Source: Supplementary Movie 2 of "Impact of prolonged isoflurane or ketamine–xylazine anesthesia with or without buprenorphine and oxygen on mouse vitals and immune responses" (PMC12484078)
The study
The authors compare isoflurane (Iso, carried in oxygen), ketamine–xylazine (KX) and KX with added oxygen (KXO2) in mice, measuring vital signs and immune responses to an inactivated influenza vaccine.

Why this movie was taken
It shows T cells in the surgically exposed popliteal lymph node of living, anesthetized C57BL/6J mice, imaged by two-photon microscopy from about 2 h after footpad vaccination. Iso mice also got buprenorphine beforehand. Three panels, left to right: KX, KXO2, Iso. Transferred T cells carry GFP (green); green lines are most likely their manual tracks. Also labelled: transferred B cells (CMTMR dye), transferred neutrophils (ECFP), CD169 macrophages (far-red antibody) and collagen (second harmonic). Display colours are not stated; probably red B cells, cyan neutrophils, white macrophages, blue collagen. Each time point is a 40 µm deep stack, every 30 s, for about 30 min. Scale bars 100 µm.

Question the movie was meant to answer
Does T cell movement in the lymph node, in speed or straightness of path, depend on the anesthetic protocol?

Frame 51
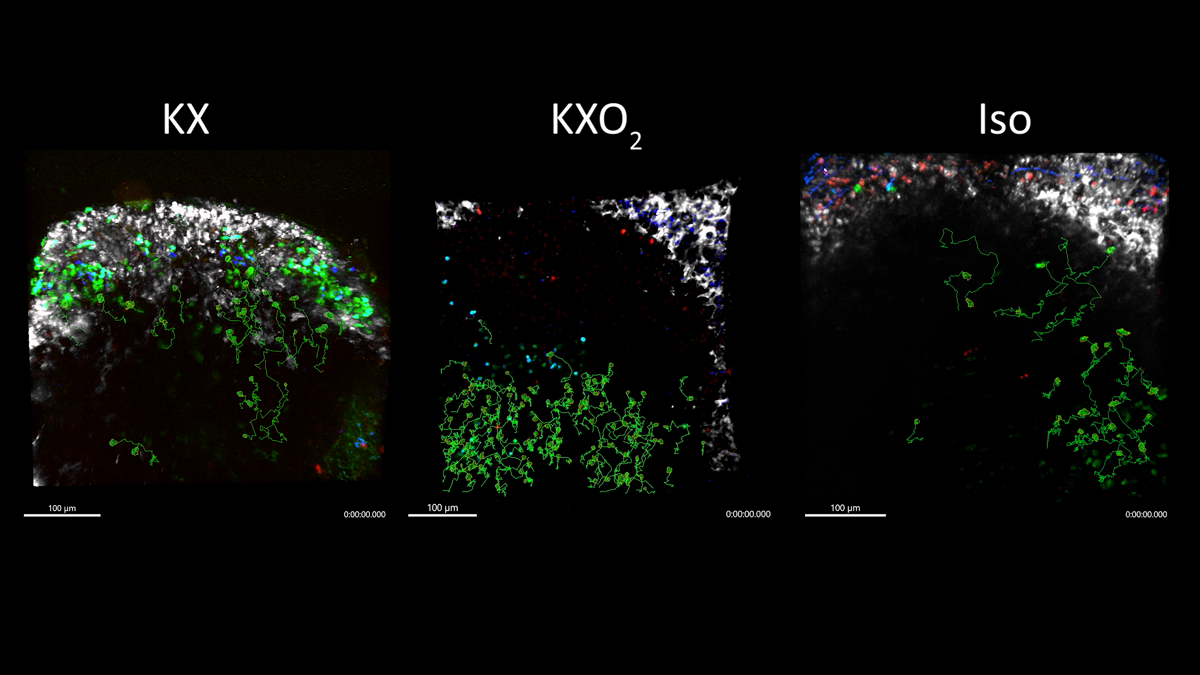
This lymph node filters lymph from the vaccinated footpad: CD169 macrophages capture incoming antigen, while T cells crawl through the deeper tissue scanning dendritic cells. In other studies, naive T cells move at about 10 µm/min in a stop-and-go, near-random walk, guided by the stromal network [PMC4865483] and sustained by CCR7 ligands and oxygen. Anesthesia could alter this by lowering blood flow, oxygenation or temperature, or by acting on the T cells directly; the movie asks whether speed or straightness suffers.

About 2 h after vaccination, macrophages form a dense band at the node's margin under KX and isoflurane, but an open meshwork in the field's corners under KXO2. Under KX, GFP cells crowd the band. Many carry the second signal and are probably neutrophils, since the authors' neutrophil movie of this field follows cells there; the tracked T cells lie at the band's inner edge and deeper. Under KXO2, tracked T cells lie deep, with neutrophils along their edge; under isoflurane they are sparser and mostly deep.

Each track is drawn in full from the start, and thin outlines mark where its T cell is now. The paths wind, some over tens of micrometres, so T cells migrate under every protocol. Because the sampled regions differ, tissue niche could mimic an anesthetic effect.

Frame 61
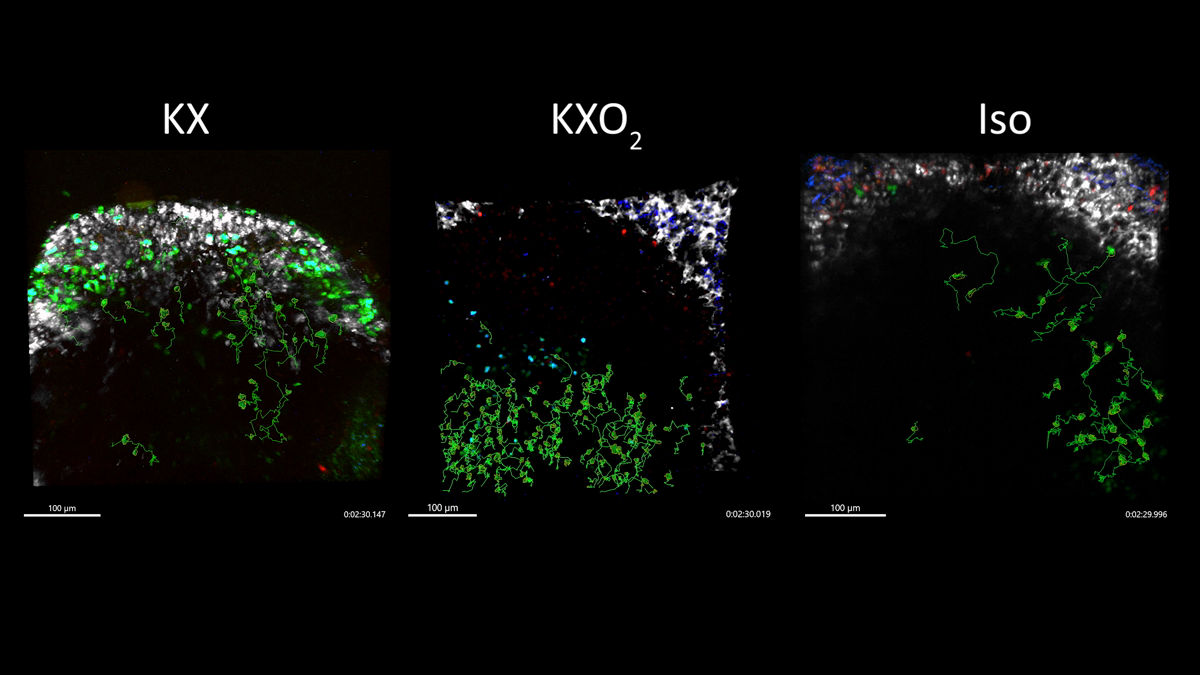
Over these 2.5 minutes, tracked T cells under all three protocols mostly probe locally rather than travel: most end less than 10 µm, about one cell diameter, from where they began. Under isoflurane, one T cell at the inner edge of the macrophage band stays in place, although its track runs deep into the tissue. Two others, farther in, change between rounded and stretched shapes and shift by 10–13 µm. Under KX and KXO2, typical displacements are about 5–6 µm. Such pauses with shape change fit stop-and-go crawling, in which a T cell reorganizes its actin cortex and samples nearby dendritic cells or stroma before moving on; those partners are not labelled here, so the contacts are inferred.

Under KXO2, the probable neutrophils hold nearly the same positions along the T cells' edge, with no sign of swarming. Under KX, GFP cells remain crowded in the macrophage band, and changes in overlapping signal there cannot be separated from tissue shifting in depth. The macrophage network shows no clear remodelling. The interval is too short to rank protocols by speed or straightness.

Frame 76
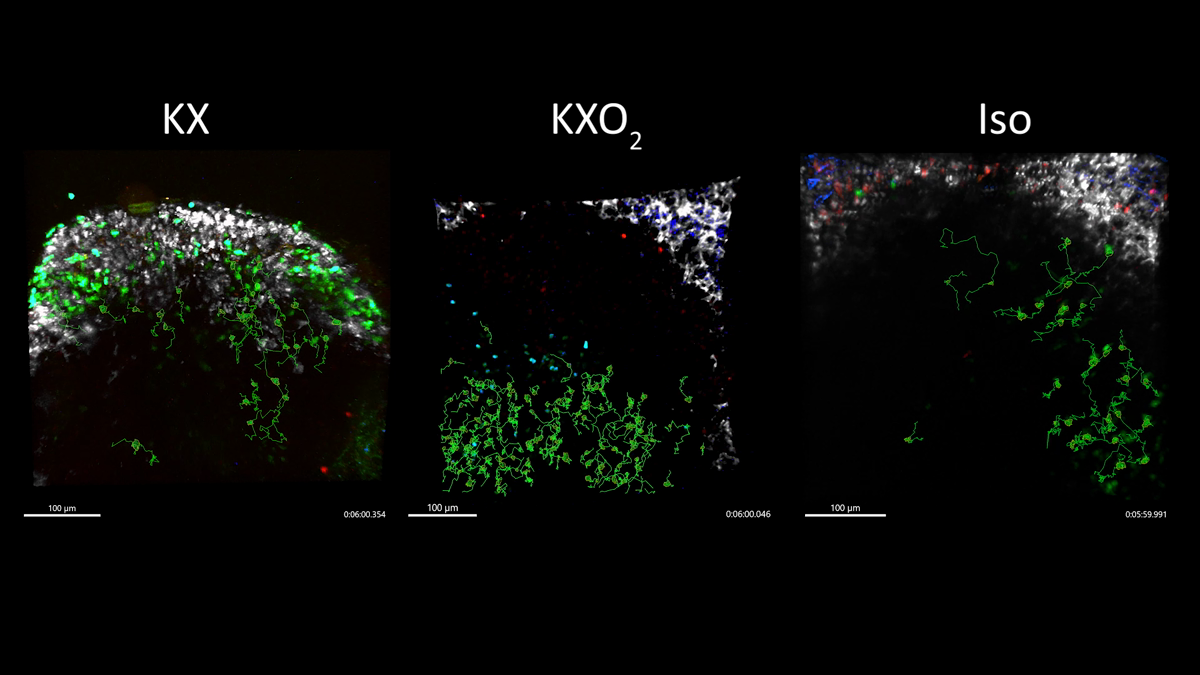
T cells are now clearly on the move, and runs mix with pauses under every protocol. Under isoflurane, the T cell on the long winding track covers about 27 µm in 3.5 min, and another runs about 37 µm, roughly 10 µm/min, while the one at the edge of the macrophage band still sits nearly still. Tracked T cells under KX typically shift 9 µm and under KXO2 7 µm, the fastest KX cells about 20 µm. This spread within each node is larger than the difference between nodes.

In the KX macrophage band, GFP cells keep changing shape and neighbours without leaving as a group, which fits active crawling, although a few micrometres of tissue drift contribute. Two cells carrying GFP and the second signal, probably neutrophils, brighten at or just outside the capsule and stay nearly in place. They may be coming into the imaged depth, so this is not evidence that they crossed the capsule.

Under KXO2, the probable neutrophils shift only locally and still do not swarm. Under isoflurane, one GFP cell in the macrophage band stays put while its neighbour is lost from view, probably by changing depth. CD169 macrophages keep their arrangement, as expected of resident sinus cells.

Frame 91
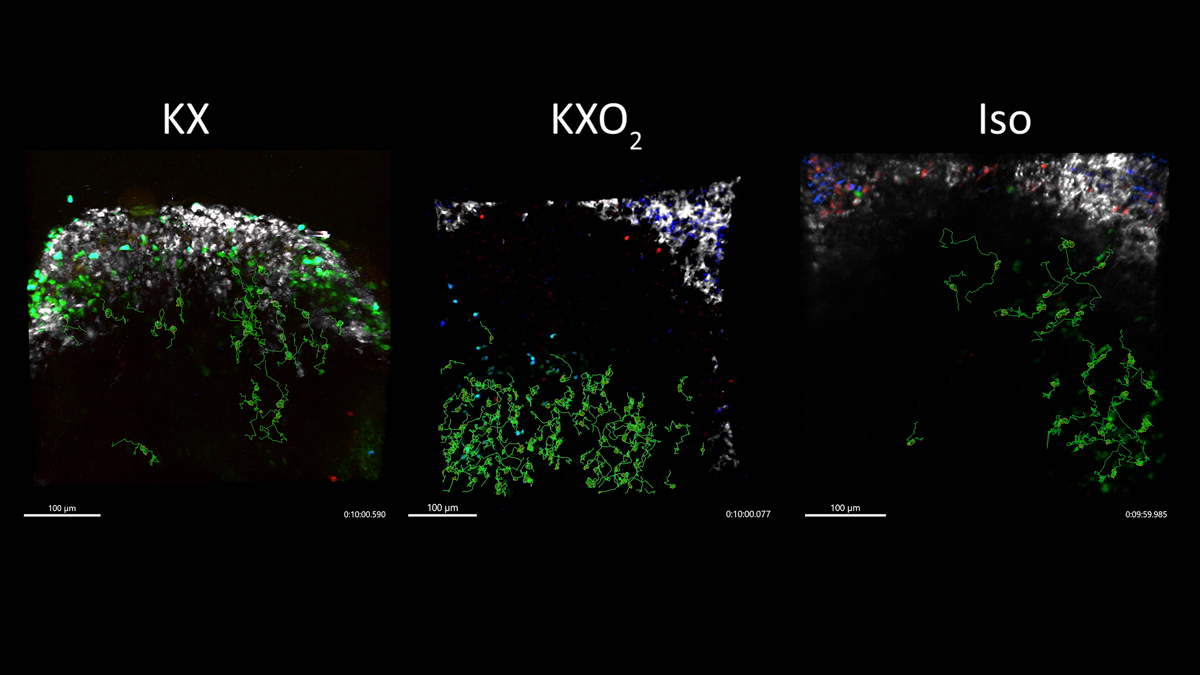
The tracked T cells now show stop-and-go crawling directly. Under isoflurane, the T cell on the long winding track pauses from about 6 to 8.5 min, then runs about 20 µm in 1.5 min; the T cell that had waited at the edge of the macrophage band begins to move inward. Under KXO2, one T cell covers about 26 µm in 3 min, and under KX the fastest shift about 20 µm. Fast cells therefore exist under every protocol.

Under KX, the tissue slides inward by only about 4 µm, and against that frame double-signal cells in the band regroup and one elongated cell rounds up. Another appears briefly at the capsule edge, then is lost, probably passing through the imaged depth. GFP cells also thin out and dim on both flanks of the KX node. Some may be crawling deeper, but loss on both sides at once, with no matching arrival below the band, fits a shift in depth at least as well. It is not evidence of coordinated exit.

Probable neutrophils under KXO2 rearrange locally, with one bright cell lost and still no swarm. An untracked GFP cell in the isoflurane macrophage band stays parked.

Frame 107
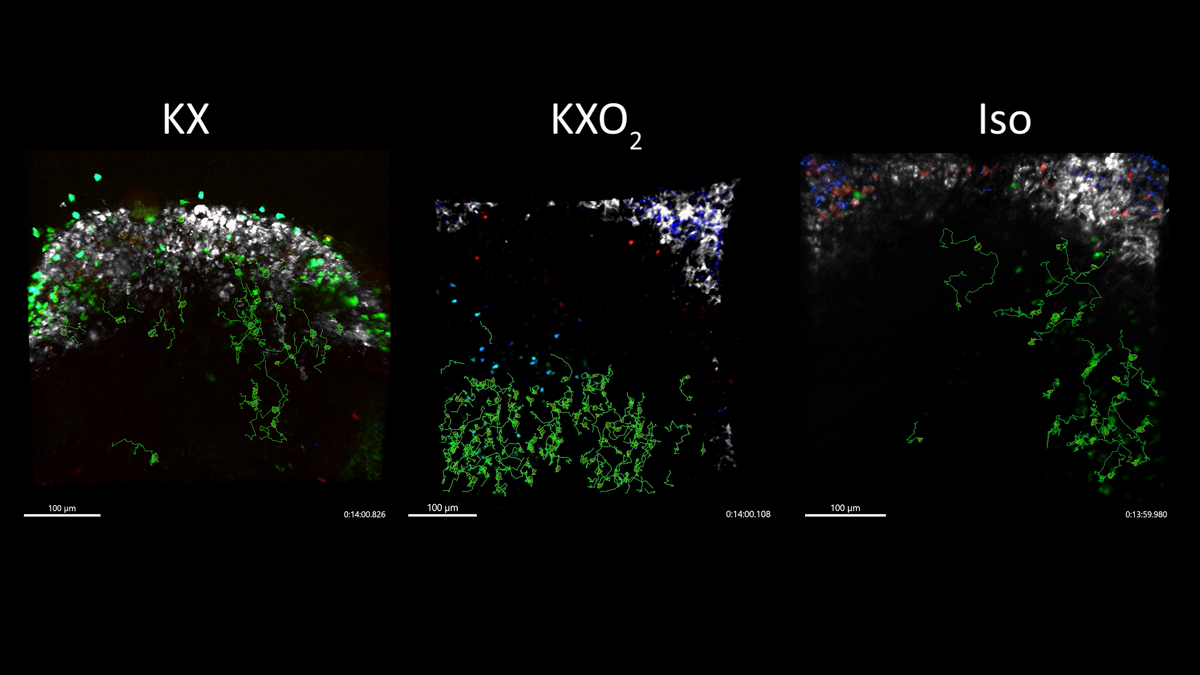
T cells keep migrating in all three nodes, at similar typical distances of about 9–10 µm in 4 min. The isoflurane T cell on the winding track covers about 34 µm, and a KX T cell just below the macrophage band about 28 µm, of which roughly 4 µm is tissue drift. Other cells in the same fields barely move, including the GFP cell parked in the isoflurane band.

Under KX, cells carrying the second signal become more prominent along the capsule and fewer in the macrophage band beneath. One appears outside the capsule near 11 min and stays close by, while the older cell there holds its place. This could be local migration toward the subcapsular sinus or exposed capsule, perhaps drawn by lymph-borne vaccine or surgical irritation. However, no cell can be followed across the band, so cells arriving and leaving through depth remain a strong alternative.

A capsular cell flickers to the second signal alone for a single time point, too briefly for changing gene expression and probably a lapse in imaging. The authors' neutrophil movie of this field follows these capsular cells as neutrophils, so they should not be counted as T cells.

GFP cells on the KX flank thin further. Under KXO2, neutrophils still do not swarm.

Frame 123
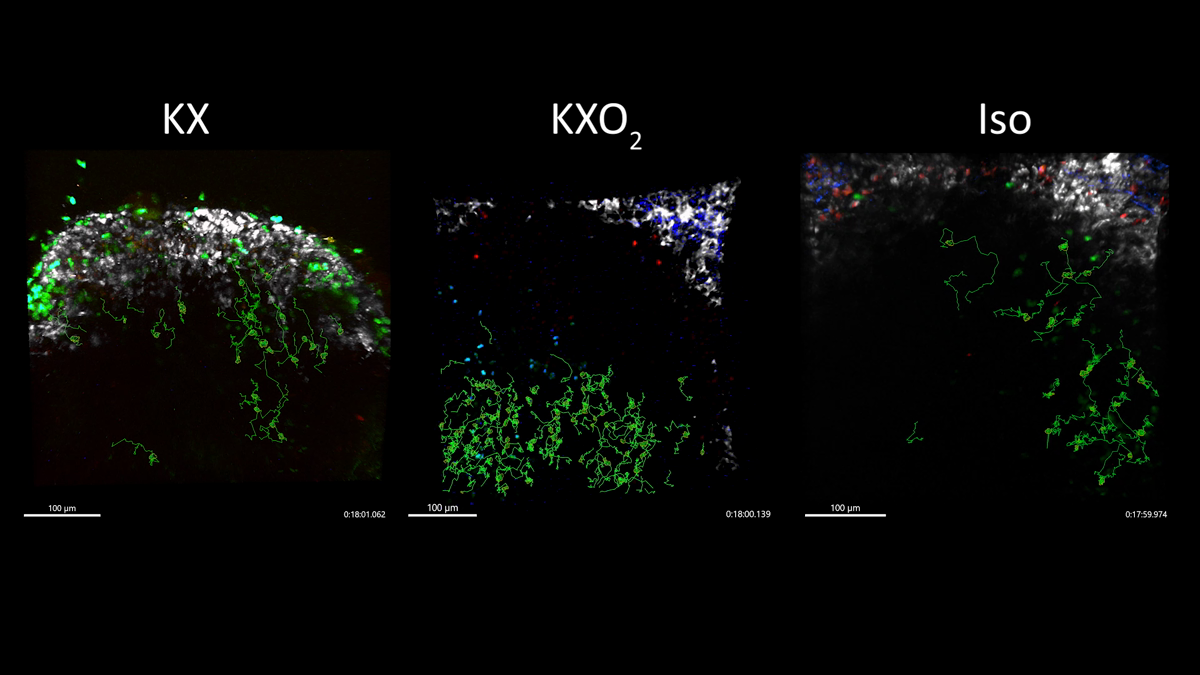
In the KX node, GFP cells pack into a denser cluster in the macrophage band on one flank while those deeper on that flank fade from view. The share of clustered cells carrying the second signal stays low, roughly one sixth by area, so most are probably T cells rather than neutrophils. Neutrophils do cluster near sinus macrophages about 2 h after the same kind of vaccine [PMC6881817], but here they could be only a minority. The cluster also lies at the edge of the imaged field, so cells could have entered from outside, through depth or with the drifting tissue. The isolated cell beyond the capsule stays rounded, then elongates after about 17 min, so it is probably alive and motile.

Under isoflurane, the T cell on the winding track continues without a break, ending about 36 µm from where it was, or 9 µm/min, close to the usual naive T cell speed. It is unusually mobile: tracked T cells typically shift about 7 µm under isoflurane, 10 µm under KX and 11 µm under KXO2 over the same 4 min. That order reverses from one interval to the next, so it does not rank the protocols. Under KXO2, neutrophils shift locally without clustering.

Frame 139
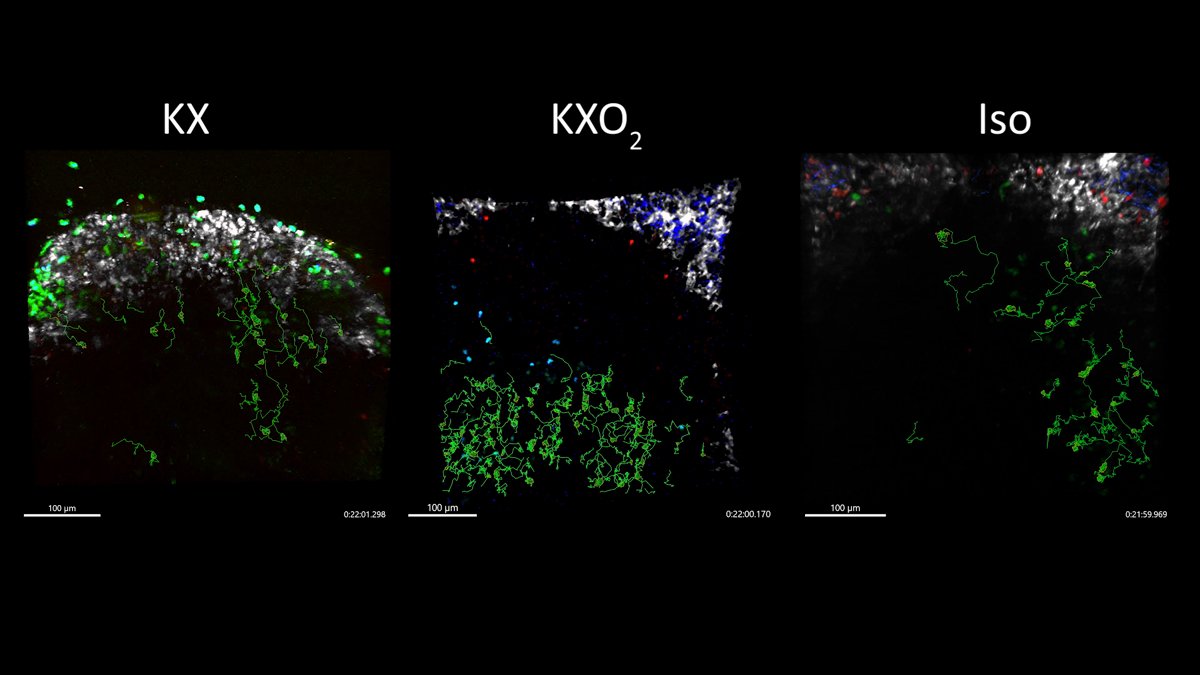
B cells, not just T cells, are motile in the KXO2 node. One probable CMTMR B cell crawls along the inner side of the macrophage band and slightly deeper, covering roughly 20 µm in 4 min and slowing after about 21 min. Its neighbour and the macrophages move only about 4 µm, so tissue drift cannot explain it. About 5 µm/min is near naive B cell speeds in other studies. Neutrophils there dim, brighten and shift locally, still without swarming.

Under KX, more rounded, double-signal cells line the outer capsule in a spaced row, while GFP cells in the flank opposite the cluster fade. The outer row could be neutrophils recruited to the surgically exposed surface, but no cell is seen crossing, so changing depth remains possible. The flank cluster is largest near 20 min and still packed at 22 min.

Under isoflurane, the T cell on the winding track turns back on itself at the end of its path: it loops there and ends only about 12 µm from where it was, which is searching rather than arrest. Another T cell runs about 30 µm in the same time. The parked cell in the band dims but keeps its position. Protocols remain unranked.

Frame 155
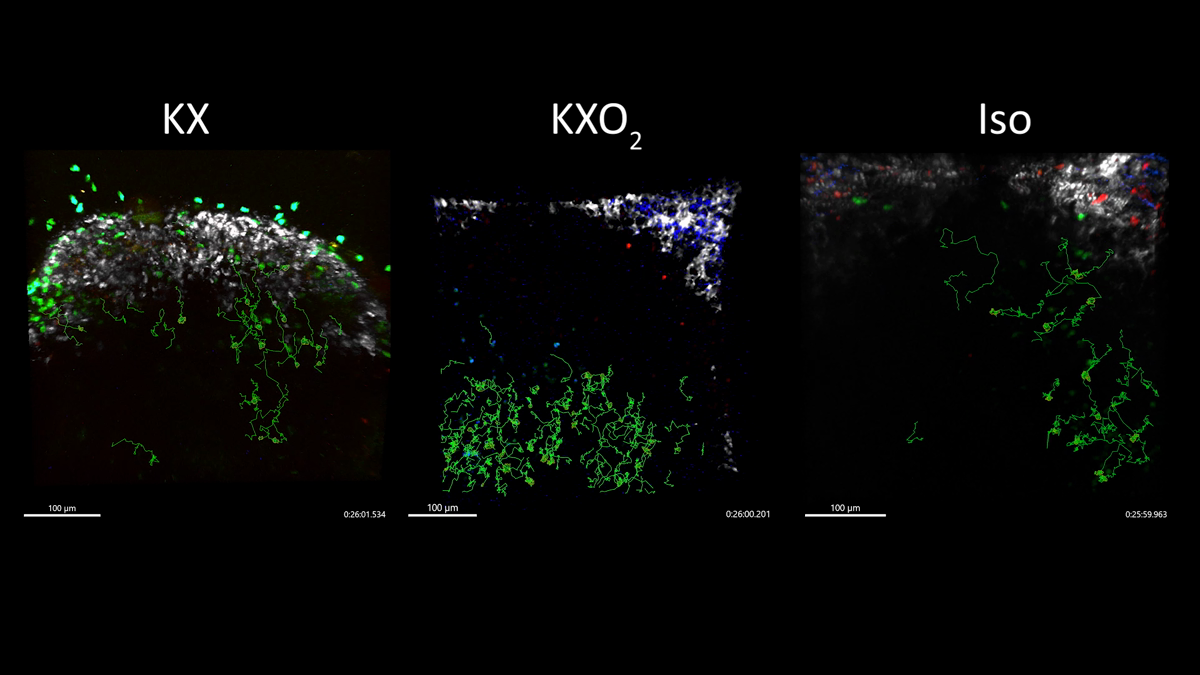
In the KX node, the flank cluster is loosening. It shrinks by about a quarter from 22 to 25 min, leaving a smaller group against the outer edge while the capsule nearly holds position. Meanwhile a GFP-bright cell appears just outside the capsule by about 24 min and shifts locally, and another joins it near the isolated cell by 26 min. Cells gathering at the exposed surface could be neutrophils drawn by surgical injury, bleeding into the GFP channel, but none is seen crossing, so arrival through depth remains possible.

Under KXO2, two probable B cells are lost as neutrophils dim and the macrophage band on that side thins. Such joint loss suggests a small depth shift rather than cells leaving together.

Under isoflurane, the T cell on the winding track keeps moving along the last hook of its path until about 24 min, then is lost from view, probably by leaving the imaged depth. From its start it travelled only about 75 µm net in 24 min because of its turns. Another T cell continues to move, by about 19 µm in 3 min. CMTMR B cells in the band become more prominent, while one GFP cell stays nearly in place. The protocols remain unranked.

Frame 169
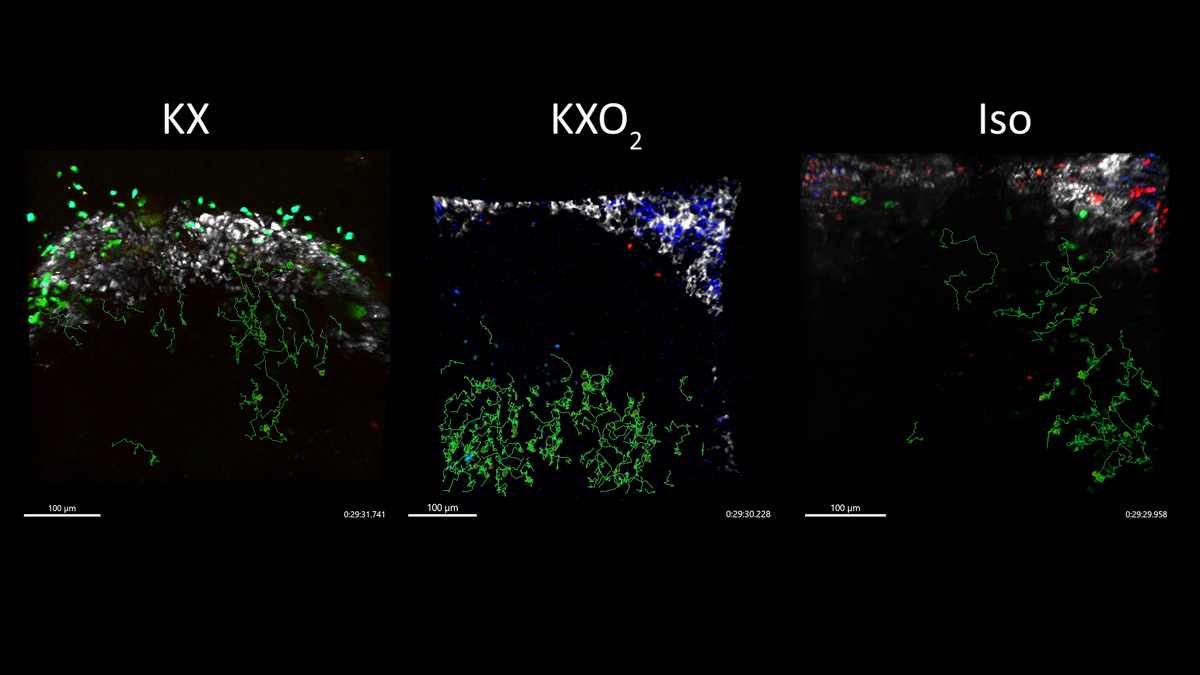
Nothing in the final minutes separates the protocols. Fewer T cells can still be followed in each node, as signals dim and cells leave the imaged depth; those that remain shift by roughly 7–10 µm in 3.5 min, and tissue drift accounts for part of that.

In the KX node, a smaller flank group stays near the outer edge while its members rearrange, now with little second signal, so it is probably mostly T cells. Double-signal cells, probably neutrophils, become bright among the outermost macrophages from about 26.5–27.5 min and stay there. Those beyond the capsule stretch and round up again without streaming in either direction, consistent with local patrolling of the exposed surface.

Under KXO2, one probable B cell creeps about 7 µm while its neighbour stays still, again independent movement; neutrophils never swarm. Under isoflurane, CMTMR B cells brighten near the macrophages and faint ones appear deeper, perhaps through a depth shift, while a GFP cell in the band brightens in place.

The T cells migrated under all three protocols, with fast and nearly stationary cells in each, but a firm comparison of speed and straightness needs matched regions and several animals.

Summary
Lymph carries vaccine into the node, where CD169 sinus macrophages capture it while T cells crawl through deeper tissue scanning for antigen. Over about 30 min, the macrophages kept their overall arrangement while T cells, B cells and neutrophils moved within or around them.

Tracked T cells crawled in stops and starts under every protocol. Under isoflurane, one paused from 6 to 8.5 min, moved about 35 µm in each of the next two 4-min intervals from 10 min, then looped at the end of its path before it was lost after 24 min. Runs of 26–28 µm in 3–4 min also occurred under KX and KXO2.

Under KX, GFP and double-signal cells crowded the macrophage band at 0 min; the band later thinned as probable neutrophils appeared along and beyond the capsule, clearly by 14 min and more by 22–29.5 min. A flank cluster built up from 14 min, peaked near 20 min, then shrank. Under KXO2, neutrophils mostly shifted locally without swarming, and one probable B cell crawled independently near 18–22 min. The tissue also slid inward by some 15–30 µm over the movie, and signals dimmed, so some gains and losses of cells reflect changing depth.

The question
The movie shows no clear dependence on protocol. Following the outlines of the tracked T cells gives a typical projected speed of about 3 µm/min in all three nodes after smoothing and allowing for drift (48 track pieces under KX, 136 under KXO2, 48 under isoflurane). Over 10 min, net distance divided by path length was about 0.47, 0.46 and 0.56, with wide overlap. Fast runs near 10 µm/min and nearly stationary cells were seen side by side, so differences within a node exceeded those between nodes.

The speeds are lower than the 10 µm/min or more usual for naive T cells [PMC4865483], partly because motion in depth is lost in a projection. Small effects cannot be excluded: T cell numbers, depth and niche differ between panels, each shows one field, and isoflurane mice also received buprenorphine. Three-dimensional tracks from several animals are needed.

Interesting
Under KX, double-signal cells accumulate outside the capsule (none obvious at 0 min, about ten by 26–28 min). The authors' neutrophil movie of this field follows several of them as neutrophils. They could be responding to surgery or vaccine: neutrophils reach the subcapsular sinus after this kind of vaccination in other work [PMC6881817]. Accumulation is fairly clear, their origin is not. Unvaccinated exposed nodes and deeper stacks would test this.

The KX flank cluster gathers and partly disperses within about 15 min, yet only about one sixth of its area carries the second signal. It is therefore probably mostly T cells, perhaps held briefly near macrophages, rather than a neutrophil swarm. Confidence is low because it lies at the field edge in drifting tissue. Centred imaging with a spectrally separate neutrophil reporter would test it.

Under isoflurane, probable CMTMR B cells become brighter and more elongated among the macrophages by 29.5 min. They might be collecting antigen from sinus macrophages, as B cells do in other studies, but a depth shift is at least as likely. Labelled vaccine and three-dimensional B cell tracking, compared across protocols, would distinguish these.

